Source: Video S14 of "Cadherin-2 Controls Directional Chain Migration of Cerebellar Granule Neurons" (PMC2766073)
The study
The authors film cerebellar granule cells, young neurons that leave the upper rhombic lip, in living, anaesthetised zebrafish embryos, and test what the adhesion molecule Cadherin-2 does in their migration.

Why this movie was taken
To follow Cadherin-2 inside single migrating granule cells at high magnification. Embryos are otherwise wild-type gata1:GFP transgenics, in which granule cells are filled with GFP (green). Some cells also carry a heat-shock-driven reporter, Cdh2ΔEC2-4ΔC-mCherry (red), switched on at about 50 hours post fertilization. It is Cadherin-2 lacking ectodomains 2-4, with mCherry replacing the cytoplasmic tail; it is used to show where Cadherin-2 is and may not fully match the endogenous protein. Related figure panels are single confocal sections. The file opens with a title card; the GFP overlay is in the second part, so the first part presumably shows mCherry alone. Arrowheads were added by the authors. A clock in minutes is printed; the last frame reads 192 min. The frame interval is not stated and the last frame shows no scale bar.

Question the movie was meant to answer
Where is the Cadherin-2 reporter within a granule cell over time, and does its distribution change as the cell changes shape or position?

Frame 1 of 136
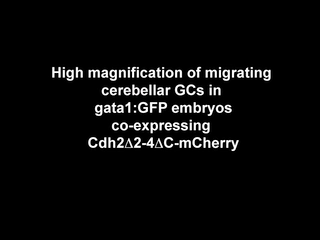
Cerebellar granule cells are young neurons that leave the upper rhombic lip and travel through crowded tissue to their final positions. Migrating neurons generally extend a leading process, then draw the nucleus and soma forward after the centrosome and release the rear, so adhesion has to be made and broken in the right places. Cadherin-2 (N-cadherin) can supply such adhesion: its outermost ectodomains bind cadherin on neighbouring cells, while its tail binds p120- and β-catenin, the latter linking it through α-catenin to actin. Traffic through endosomes and the secretory pathway can shift it around the cell surface.

The experiment asks whether Cadherin-2 is spread evenly or concentrates at one part of the cell, and whether that site changes as the cell moves. GFP fills the granule cells and reports their shape; Cdh2ΔEC2-4ΔC-mCherry reports where the cadherin goes. Because this reporter lacks the catenin-binding tail and most of the ectodomain, it probably shows where the remaining sequences can carry or hold it, rather than adhesive strength, and some of its signal could be protein in transit inside the cell.

No cell is visible yet: this frame is a title card naming the co-expressing granule cells, so their starting shape, polarity and reporter distribution remain unknown.

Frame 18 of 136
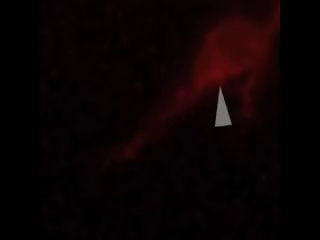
The granule cell is already polarised, and its Cadherin-2 reporter is unevenly spread. A rounded soma tapers into one long process, and mCherry is strongest where the two meet, the site marked by the authors' arrowhead. The signal continues more weakly along the process, with a small brighter patch toward its far end. The dimmer, rounded area behind the bright zone is probably the nucleus, which excludes a membrane protein.

In many migrating neurons the Golgi and centrosome sit in front of the nucleus, at the base of the leading process. The enrichment could therefore be reporter in the secretory or recycling pathway, surface cadherin gathered at a contact, or both; a thicker cell body there could add to it. Calling the process "leading" is still a guess, because no movement has been seen. Reporter in adjacent cells or processes blurs the soma's other side, and the image appears to be fading in, so its dimness says nothing about expression level.

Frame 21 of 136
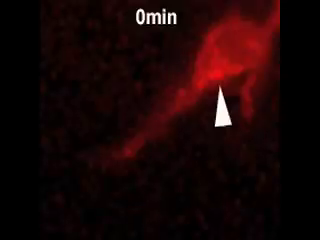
The granule cell has not changed: the clock reads 0 min, and soma, process and arrowhead brighten together in place as the title fade ends, so the rise is not new Cadherin-2 synthesis. What we gain is the true starting distribution.

The reporter is most concentrated in a compact patch on one side of the process base, with a weaker band running along the front of the presumed nucleus and a thin rim around the soma. That pattern fits a membrane protein with both a surface pool and a perinuclear, probably Golgi or endosomal, pool; a single channel cannot separate them. Small bright spots along the process could be transport vesicles or contact sites. Past the last spot, faint signal spreads out, possibly a growth cone. The short strand beside the soma could be a second process of this cell or part of a neighbour, which the GFP should help settle.

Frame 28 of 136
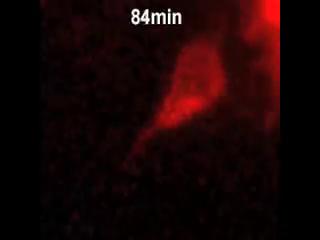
The granule cell is now migrating: it draws its soma toward the MHB-facing process while that process also withdraws, so "leading process" is justified. From 0 to 84 min the soma moves forward by about half its own length; neighbouring granule cells drift the same way by less, leaving a net advance of roughly 40% of a soma length. The process shortens to a little over half, because the soma gains on it and its visible tip pulls back by a similar amount, though some thin membrane could have left the optical section. The 12 min mCherry image repeats the 0 min one, so the first step is not resolved.

The Cadherin-2 reporter travels with the soma but stays ahead of the dim presumed nucleus: a compact spot at 36-48 min becomes a broader cap across the nuclear front by 72-84 min. This fits a polarised pool, secretory, recycling or at the surface, moving forward with or before the nucleus. The front cytoplasm also swells, so volume may add to the cap.

Between 24 and 60 min the rear separates from neighbouring labelled cells, presumably by releasing adhesions, and no matching rear accumulation appears. The side strand stays behind, so it probably belongs to a neighbour.

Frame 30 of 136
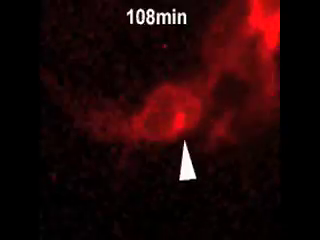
The granule cell's nucleus has apparently passed its Cadherin-2 pool. At 84 and 96 min the reporter still formed a broad cap in front of the presumed nucleus. By 108 min the soma is rounder, the dim nucleus fills its front, and a compact, intense bar lies against the nucleus's rear flank, so "ahead of the nucleus" no longer holds. The bar sits close to where the cap was at 96 min while the soma has moved on, which suggests that the nucleus moved forward past a nearly stationary pool rather than the pool travelling far back.

A surface contact held in place would give this pattern: in cultured mouse granule neurons the soma slides past adhesion plaques of JAM-C and Cadm3 that formed in the leading process (PMC4289176). A Golgi or recycling pool left behind by the nucleus would look similar, and rolling of the cell through the optical section could exaggerate the shift.

The old process is now barely visible, while broad, faint signal extends from the nuclear side at a new angle, roughly along the midbrain-hindbrain boundary, probably a new or redirected process. The cell may therefore be turning at the boundary as well as advancing.

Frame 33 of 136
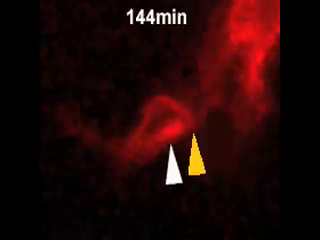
The granule cell spreads its Cadherin-2 pool along the side of the nucleus, without yet returning it to the front. The compact bar behind the nucleus at 108 min has dispersed by 120 min. By 132 min the reporter forms a long band down one flank of the presumed nucleus, which gathers into a thick patch by 144 min. The authors' two arrowheads, one under the patch and one near the soma's rear, advance together, and their separation does not grow.

The pool's small advance from 108 to 144 min is no greater than the shared drift of soma and neighbouring cells. A contact holding the pool beside a neighbour therefore remains possible, as do surface membrane spreading along the flank, Golgi or endosomal membrane moving around the nucleus, and a turning cell.

The soma itself gains little on its neighbours, but narrows from round to wedge-shaped, tapering into a bent process. That supports the redirected process suspected earlier. The cell is probably re-establishing front-rear polarity before another nuclear advance, which has not yet been seen.

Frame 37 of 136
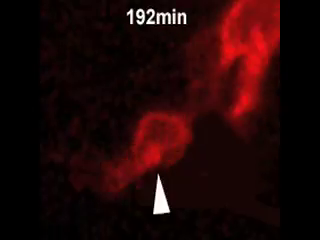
The granule cell has returned its main Cadherin-2 pool to the front of the nucleus: ahead, then behind, along the flank, and ahead again. The flank patch stretches forward by 156 min, and by 168-192 min mCherry is concentrated toward the process base, clearest at 192 min, beside and in front of the dim presumed nucleus. The pool gains about a fifth of a soma length within the cell after 144 min, and the flank behind it loses its bright band, which favours redistribution over new accumulation alone. Flow along the surface is a strong candidate, because in another film from this study photoconverted clusters of the same truncated cadherin moved along a granule cell's edge to its front within 40 min. A Golgi or recycling pool following the centrosome, or cell rotation, remains possible.

The process also reorganises: its bent outer part fades by 156 min, leaving a straighter, thicker process that lengthens by 180 min. The soma narrows, then rounds by 192 min. Its displacement is modest and matched by neighbouring cells, so a second nuclear advance is not established; the pool can move forward without one. The flat dark area beside the soma looks masked, so it cannot show a clean rear detachment.

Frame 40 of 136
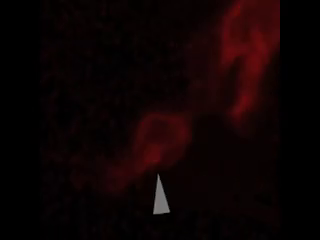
The granule cell has not changed: the arrowhead dims together with the soma, process and neighbouring cells while all stay in place, so this is the sequence fading out after 192 min, not loss, degradation or bleaching of the Cadherin-2 reporter. The last state recorded is therefore a rounded soma with its brightest Cadherin-2 pool still at the process base, in front of the presumed nucleus, and weaker signal around the soma rim and along the process.

The mCherry sequence thus ends with the pool forward but no second nuclear advance, so it shows one excursion around the nucleus in one cell and cannot say whether this repeats with each step. The GFP overlay should help test whether the bright pool exceeds what local cytoplasmic volume would give, and whether the dim area moves as a nucleus would. GFP can enter nuclei, however, so it may not outline the nucleus directly.

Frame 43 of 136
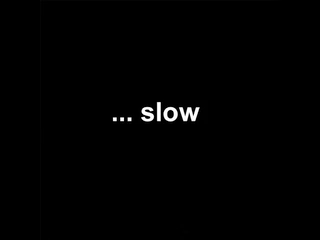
The granule cell did nothing new here: the mCherry sequence finishes fading with soma, process and neighbours still in place, and a card reading "... slow" follows. What comes next is probably the same recording replayed more slowly, so if the clock restarts at 0 min, any return of the Cadherin-2 pool behind the nucleus will be the same excursion seen again, not evidence that it repeats with each step.

A slower replay can help in following the gradual stages, such as the cap building before the nucleus moves and the pool creeping forward along the flank. It cannot fill in the jump from front to rear between 96 and 108 min: the clock readings so far are about 12 min apart, long enough for a nucleus to slip past a Golgi or recycling pool, or for the cell to roll, without either being caught. The GFP comparison still has to wait.

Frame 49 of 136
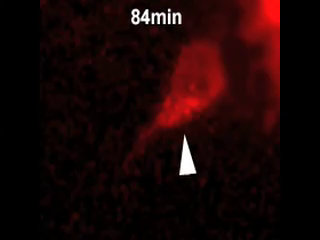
The granule cell is shown again at 84 min, now in the slow replay, with its soma drawn toward the process and Cadherin-2 reporter gathered ahead of the presumed nucleus. This is the same advance seen earlier, not a second cycle.

The held view shows that the cap is not uniform. A compact bright patch lies against the nuclear front, with smaller spots toward the process base and one isolated spot within the dim nuclear area, probably in membrane above or below the nucleus. This clustering favours a Golgi or endosomal pool over an even sheet of surface cadherin, though clustered surface contacts could look similar. The soma's rear has only diffuse signal and is separated from the neighbouring labelled cells, so this cell shows no strong trailing-edge accumulation at this point.

The dim area's edges are soft, so mCherry alone locates the nucleus only roughly, and the exact moment it passes the pool will remain uncertain.

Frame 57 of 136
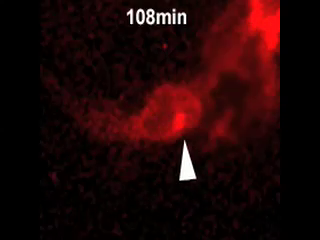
The granule cell pulls its rear and presumed nucleus forward in two phases; this is the same excursion replayed, not a second cycle. From 84 to 96 min the soma advances and stretches into a spindle, its thin process shortens to a blunt stub, and the Cadherin-2 cap stays in front. By 108 min the soma's rear has moved forward while its front edge stays near its 96 min position, so the cell rounds up. The dim nuclear area now lies at the front, with the reporter condensed behind it.

A shortening rear and nearly fixed front fit the nucleus being pushed past its Cadherin-2 pool; in other migrating neurons, rear actomyosin contraction can provide that push. Myosin is not shown, and pulling from the front remains possible. The condensation could be Golgi or endosomal membrane compacted beside the nucleus, or clustered surface cadherin. Neighbouring strands also change at 108 min, so a shift in optical plane may sharpen the apparent switch.

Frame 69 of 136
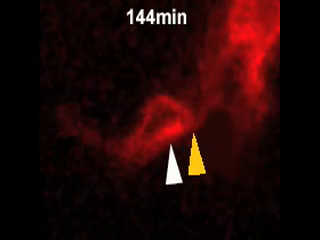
The granule cell is rebuilding a tapered front while its Cadherin-2 pool spreads along the nuclear flank; this is still the same excursion replayed. At 120 min the compact rear bar has loosened into diffuse patches, with a small spot nearer the process base. By 132 min they form a continuous flank band, still brightest near the rear, and only by 144 min does that bright part shift modestly forward. Transfer to the front is therefore incomplete.

At the same time the dim nuclear area, which filled the front at 108 min, becomes narrower and leaves reporter-bearing cytoplasm between itself and the process. Some of the apparent return may therefore come from the front extending beyond the nucleus. Surface cadherin spreading along the flank, or Golgi or endosomal membrane beside the nucleus, would fit, though cell rotation could expose the same flank.

A thin side branch at the process base at 120 min is no longer distinct by 144 min, possibly a brief exploratory protrusion.

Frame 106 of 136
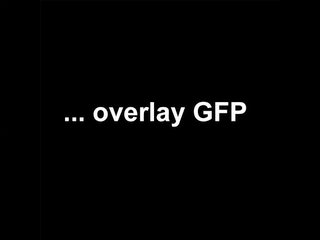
The granule cell first re-polarises with little net advance, then carries its Cadherin-2 pool to the process base; this is the end of the same excursion, replayed. Between 144 and 156 min the wedge-shaped soma becomes an oval aligned with its process, while the process base stays nearly in place. The Cadherin-2 patch holds its position along the same flank, while the soma's back and the dim presumed nucleus sit a little farther from the process. This part of the pool's return is therefore relative. A surface contact or a Golgi pool holding near the process base while the nucleus settles back would fit, but so would a cell rotating in the section. Masking beside that flank could also trim surface signal there.

From 168 min the process is longer and the reporter extends into its base. At 180 min the brightest spot lies beside the nucleus, and at 192 min it lies at the process base, with the soma rounder. The soma gains nothing clear on its neighbours, so the forward shift of the pool does not accompany a second nuclear advance. The replay then fades, and a card announces the GFP overlay. The key comparison comes next: mCherry enriched where GFP is not would mean the cadherin is concentrated there, beyond what cytoplasmic thickness explains.

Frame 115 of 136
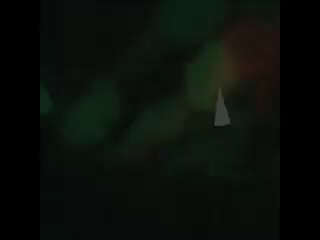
The granule cell is not shown moving here: the GFP overlay is only beginning to fade in and no clock is readable, so this is a first look at cell identity, not a new step of migration.

The mCherry-rich area has the position and outline of the soma followed in the mCherry sequence at 0 min, so it is the followed cell rather than a neighbour. GFP in it is weak, while several neighbouring granule cells are GFP-filled with little or no Cadherin-2 reporter, as expected if only some cells inherited the heat-shock construct.

The arrowhead marks where the front of this soma overlaps a much brighter GFP-filled body that also extends beyond the reporter's outline. Part of that body therefore belongs to another cell, and probably all of it does. Its GFP would then say nothing about the thickness of the followed cell's cytoplasm at the process base, so the volume question stays open there.

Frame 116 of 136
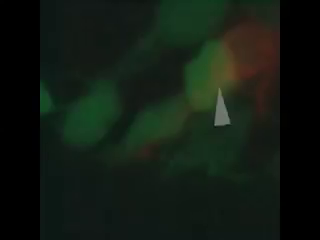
The granule cell has not changed: GFP, mCherry and the arrowhead brighten together in place as the overlay fades in, so this is no rise in Cadherin-2.

The clearer view supports two overlapping cells. The followed soma carries reporter and weak GFP. The bright GFP body lies across its front, and its far side is nearly GFP alone, as expected for a granule cell without the heat-shock construct. The side where both signals mix is then an overlap in depth or a tight contact, not a polarised half of one soma.

The thin strand beside the soma carries mCherry with little GFP, and probably belongs to another reporter-bearing cell behind. Toward the migration front, an elongated GFP-filled body lies beside the followed cell's process, with a reporter spot near its edge. The process may be running along this second granule cell, as cells in a chain do, so reporter there could be at a contact.

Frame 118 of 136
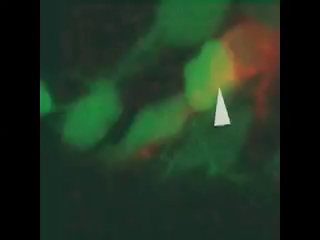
The granule cell has still not moved: soma, neighbours and arrowhead brighten together as the overlay fades in, so the stronger Cadherin-2 signal reflects the fade, not new protein.

The followed soma now shows a brighter reporter border around a dim, rounded interior with weak GFP, the arrangement expected of a membrane protein around a nucleus and cytoplasm. The presumed nucleus of the mCherry sequence can therefore belong to this reporter-bearing cell.

The GFP-rich zone at its front lies partly outside the reporter border, so it is better read as an overlapping granule cell than as this cell's nucleus. The reporter band within the overlap is the front of the followed soma, where the arrowhead marks the pool. Because the neighbour's GFP adds to the signal there, the overlay cannot yet test whether reporter exceeds cytoplasmic volume. Reporter also continues along the narrow junction with the next GFP-filled body, probably the followed cell's process passing beside it.

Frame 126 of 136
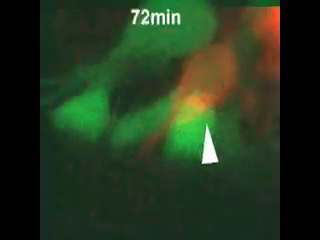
The granule cell slides forward across a brighter GFP-filled neighbour while keeping its Cadherin-2 pool at the process side. From 12 to 60 min the round GFP body shifts only slightly, whereas the reporter-outlined soma moves over it, until reporter lies both behind the body and as a cap and strand ahead of it. The soma's own GFP stays weak throughout, at a similar level behind the body at 36-60 min and in its dim interior at 72 min, so one reporter-bearing cell can be followed across the interval.

At 72 min the round body is gone from the soma, and bright GFP lies just ahead of its front, where a fainter body was already present at 60 min. Either the neighbour has slipped past or, perhaps more likely in a single section, the optical plane has shifted.

The cap overlaps this neighbour's GFP, so the overlay cannot yet show whether reporter exceeds cytoplasmic volume. It does place the pool where the cell touches or overlaps another granule cell. The mCherry process runs beside the elongated GFP body and beyond it, which fits migration along a neighbour; zebrafish granule cells move in contact with each other rather than on glia (PMC10368569).

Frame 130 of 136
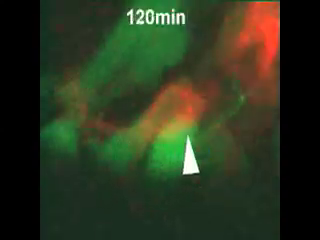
The granule cell draws its soma forward and its nucleus apparently passes the Cadherin-2 pool, and this happens in a single cell. One mCherry-outlined soma with weak GFP can be followed from 72 to 120 min, while the bright GFP body stays beside its front as a separate neighbour.

Most of this interval's advance comes between 84 and 108 min, when the soma moves by nearly half its length, about two to five times the neighbours' shared drift. The reporter forms a cap at the front through 96 min. By 108 min a GFP-containing, reporter-poor zone, probably the nucleus, fills the front, with a compact mCherry spot behind it that spreads by 120 min. At 108 min GFP is also somewhat raised under the spot, probably by blur from the bright neighbour, so volume cannot be excluded then. By 120 min reporter is about 1.4 times its level elsewhere in the soma while GFP is nearly even, so cytoplasm explains little of the remaining enrichment.

The spot's place near the neighbour fits surface cadherin at a contact that the soma slides past; Golgi or endosomal membrane remains possible. Dimming and recovery of neighbouring GFP suggests that an optical-plane shift contributes.

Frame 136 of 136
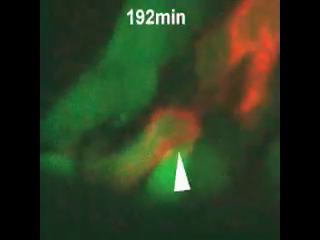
The granule cell brings its Cadherin-2 pool back ahead of the nucleus with no clear advance over its neighbours. By 132-144 min the reporter lies along the flank touching the bright GFP neighbour, and by 168-192 min a distinct patch sits toward the process base, about a fifth of a soma length farther forward within the cell. A GFP-containing, reporter-poor zone, probably the nucleus, stays inside one soma outline. At 132-144 min reporter in the patch is more than 1.5 times its level elsewhere in the soma while GFP is about equal, so cytoplasmic volume cannot explain it. By 192 min GFP also rises toward the base, so volume may account for part of the final patch.

The band follows the interface with the neighbour, which carries no detectable reporter in views without masking. Surface cadherin moving along this contact therefore rivals Golgi or recycling traffic around the nucleus. The rear rim stays labelled, so only part of the pool relocates.

The process holds both GFP and reporter and lengthens after 156 min, so it probably belongs to this cell. Overall, the reporter shifts as the cell moves and reshapes, but this is one excursion in one cell, and truncated cadherin cannot report adhesive strength.

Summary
A migrating granule cell extends a process, then draws its soma and nucleus after it, in contact with other granule cells. One cell is followed for 192 min in mCherry, replayed slowly from 84 min, and shown again with GFP, so the replays are not repeated cycles.

At 0 min the Cadherin-2 reporter is concentrated near the process base, with a weaker soma rim. By 84 min the soma has gained about 40% of its length on its neighbours, the process has shortened from both ends, and reporter caps the front of the presumed nucleus. Between 96 and 108 min the soma's rear catches up, the cell rounds, and the nucleus apparently passes a nearly stationary pool, leaving a compact patch behind it. From 120 to 144 min the reporter spreads along one flank as the cell becomes wedge-shaped. By 168-192 min a patch lies again toward the process base, and the process lengthens, with no clear further advance over the neighbours. The followed cell has weak GFP throughout; the brighter GFP bodies across or beside its front are other granule cells.

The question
Partly answered. The reporter is uneven and changes place as the cell moves and reshapes: ahead of the presumed nucleus at 84 min (frame 49), behind it at 108 min (frame 30), along the flank at 144 min (frame 33), and at the process base by 192 min (frame 136). At 132-144 min (frames 131 and 132) reporter in the patch is more than 1.5 times its level elsewhere in the soma while GFP is about equal, so cytoplasmic volume does not explain that enrichment; at other times a bright neighbour or a thicker base may contribute. The rim stays labelled, so only part of the pool relocates. The movie cannot separate surface from internal protein, exclude cell rotation or focal shift, establish a repeating cycle, or show that cadherin drives movement.

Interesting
1. The reporter polarises without Cadherin-2's catenin-binding tail. Its remaining ectodomains or membrane segment may suffice for placement, or endogenous Cadherin-2 may carry it. Moderate confidence in the polarity, low in the cause. Test the reporter in *cdh2* mutants, with EC1 mutations, and beside a membrane-only mCherry control.

2. The nucleus apparently overtakes the pool at 96-108 min. In cultured granule neurons the soma slides past JAM-C and Cadm3 adhesions formed in the leading process (PMC4289176), so the pool may be a surface contact; Golgi or recycling membrane is the alternative. Moderate confidence in the passage, low in what the pool is. Image nuclear, centrosome and Golgi markers with the reporter in fast three-dimensional stacks, and perturb myosin II to test for rear pushing.

3. From 132 min, reporter follows the border with a bright GFP cell lacking detectable reporter, then shifts forward. In another film from this study, photoconverted clusters of the same truncated cadherin travel along a granule cell's edge to its front within 40 min, and chains of these cells are held together by Cadherin-2 (PMC10368569). Cadherin may flow forward along the contact with a neighbour. Low to moderate confidence. Use a pH-sensitive surface tag and photobleaching at the contact, then remove Cadherin-2 from the neighbour alone or ablate it.

